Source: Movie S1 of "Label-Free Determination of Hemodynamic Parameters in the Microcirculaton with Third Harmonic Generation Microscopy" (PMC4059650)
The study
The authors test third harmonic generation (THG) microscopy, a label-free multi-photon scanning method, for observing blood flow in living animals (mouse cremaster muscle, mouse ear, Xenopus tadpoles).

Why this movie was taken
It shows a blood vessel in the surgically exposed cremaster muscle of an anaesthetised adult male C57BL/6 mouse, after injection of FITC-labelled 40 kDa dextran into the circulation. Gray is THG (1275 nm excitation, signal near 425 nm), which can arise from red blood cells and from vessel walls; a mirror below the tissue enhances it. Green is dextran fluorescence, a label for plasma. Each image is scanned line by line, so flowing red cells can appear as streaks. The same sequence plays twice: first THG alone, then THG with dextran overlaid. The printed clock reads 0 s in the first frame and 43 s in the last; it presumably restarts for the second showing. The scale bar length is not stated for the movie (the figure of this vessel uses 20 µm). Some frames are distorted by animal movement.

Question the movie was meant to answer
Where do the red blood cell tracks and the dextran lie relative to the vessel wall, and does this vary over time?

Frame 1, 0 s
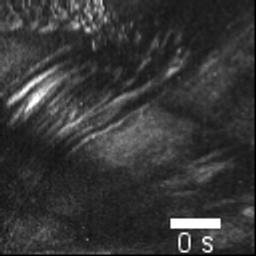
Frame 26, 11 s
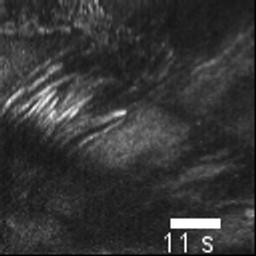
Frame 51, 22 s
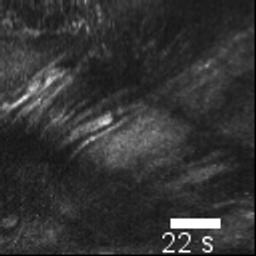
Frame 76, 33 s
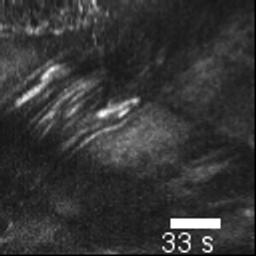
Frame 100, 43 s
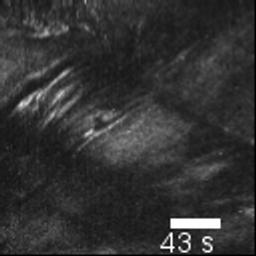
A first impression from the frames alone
Track tilt may encode a velocity profile inside each scan: central tracks are often steeper than the wall, marginal ones nearly parallel to it. Seen: at 11 s, 30 s and 43 s many tracks inside the column cut across the vessel axis at a steeper angle, while long tracks beside the muscle-side wall follow the wall (2, 17, 42 s). Jagged breaks within the column run up and down the image (17, 22, 27, 38 s), which suggests, without proving it, that scan lines run up and down and the slow axis runs across. Established geometry: a moving cell is sheared by its own velocity. If the slow axis runs across, a track parallel to the vessel means the cell keeps pace with the slow scan, a steeper track means it is faster, and a blunt one means it is much slower. Inference: the tilts would then show a fast core and slow margin in single scans, and the blunt near-wall tracks would be the slow end of that profile, not necessarily another cell type. The notes treated tracks only as positions and called flow speed unknown.

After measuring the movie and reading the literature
Streak tilts suggest faster blood mid-vessel
In one mouse muscle vessel, streaks left by red blood cells leaned more steeply in mid-vessel than beside both walls in 75 of 100 scans at the best-imaged stretch, which is probably the ordinary faster flow mid-vessel seen through slow scanning, though speed was not checked independently.

Limits first. No line scan or bead measurement exists for this vessel, so speed could not be checked independently, and the paper has no second movie. One internal check, whether streak length matches the speed implied by tilt, did not fit in absolute terms.

Blood in small vessels normally flows fastest in the middle. In a slowly scanned image this should tilt the streaks of moving cells. The tilt pattern is there: in the left stretch of the lumen streaks lean 31 degrees at one margin, 46 in the centre and 36 at the other; in the next stretch 27, 40 and 28. The centre is steeper than both margins in 75 and 63 of 100 scans, where chance gives 33. In a third stretch, with weak signal beyond mid-lumen, it is 34 of 100, so no effect there. Quiet and moving scans agree.

The scan direction is settled. The authors state that lines run top to bottom, and horizontal jitter of static tissue is shared down columns (r 0.49) but not along rows (r 0.00). A streak parallel to the vessel therefore keeps pace with the slow scan, and a steeper one is faster. Streaks are most elongated near the vessel angle and shorter on either side, as expected. Uncalibrated speeds are about 0.22-0.31 mm/s at the margins and 0.4 in the left centre.

Bending is the main rival and is stronger than it first looked: the lower wall turns to 37-41 degrees beside the left stretch, so the centre exceeds the walls by only 5-10 degrees. Bending alone should still give angles between those of the two walls, not a maximum above both. I put the velocity profile at about 75% as main cause, with bending contributing. Cells inclined by shear should reverse tilt across the axis; they do not.

Near-vertical marks in the branch and upper-right core resemble dark static tissue under the same measure, so speeds there are unsafe. The first reader's idea that blunt near-wall marks are slow cells is not supported, since fast cells can look short too; cell type was not tested.

The ingredients are in print. The source paper gives the tilt rule for aligned vessels (Fig 1e) and profiles by shifted line scans (Fig 3); a later paper derives the stretching equation. Fig 5 shows this vessel but discusses only the cell-free layer. What remains is a modest extra reading of one movie.

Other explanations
1. Vessel bending: about 15% as main cause in the left segment, and a likely contributor. The lower wall there is 37-41 deg, so a centre of 46 exceeds the walls by only 5-10. But bending predicts angles between the two wall angles, not a maximum above both with margins at 31-36. In the next segment walls are 27-30 and 34 and the centre 40.
2. Streamlines turned by the joining upper-left branch: about 15% for the upper-right core; not separable, as no far margin is seen.
3. Animal motion during the scan: under 3%. The hump is the same in quiet and moving scans (38/50 and 37/50 left), and the wall strip stays at 26-30 deg.
4. Noise or column jitter turning weak texture vertical: real. Dark static tissue gives stretch 0.65, like the branch (0.70) and the upper-right core (0.56), so those near-vertical angles are not trusted. In the left and next segments gradient energy is roughly 12-40 times the noise.
5. Red cells physically inclined by shear: would reverse sign across the axis (established fluid mechanics); the tilt is symmetric. Under 5%.
6. Scan lines running across the image: excluded.

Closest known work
Nearest: PMC4059650 (source, opened): same tilt rule and same centre-fast result, with aligned vessels and shifted line scans. What is left is only its application to this oblique, full-frame movie.

PMC6610068 (opened in part): apparent size = real size x Vscan/(Vscan - V). Same stretching equation, for one-dimensional line scans.

PMC9022085 (opened by keyword only, no match): line-scan velocity algorithms.

PMC3383695 (opening only): LS-PIV by line scanning. PMC5864934 (opening only): profiles in rat cremaster vessels by high-speed video.

From memory, not found in the searches and so untested: flow mapping from a single raster image by image correlation (Sironi and colleagues, about 2014); it may already cover the general method.

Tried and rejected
- Stretch against shear: came out against a simple quantitative fit; also below 1 in dark static tissue.
- Third segment (s 0..25): no two-sided hump, 34/100.
- Slow-scan sense from motion lags: ambiguous because motion is quasi-periodic; leftward sense is from Methods. Flow down-left is inferred from it.
- Row/column noise correlation: inconclusive.
- Dextran by subtraction: compression blocks. The green channel gives the same hump but contains THG, so is not independent. The green lumen edge gave 14 deg at x 72-94 where the ridge gives 37: edge lost in shade, not used.
- Wall fit of 44 deg: failed fit, replaced.
- Flow balance between segments, line-scan calibration: could not be run.

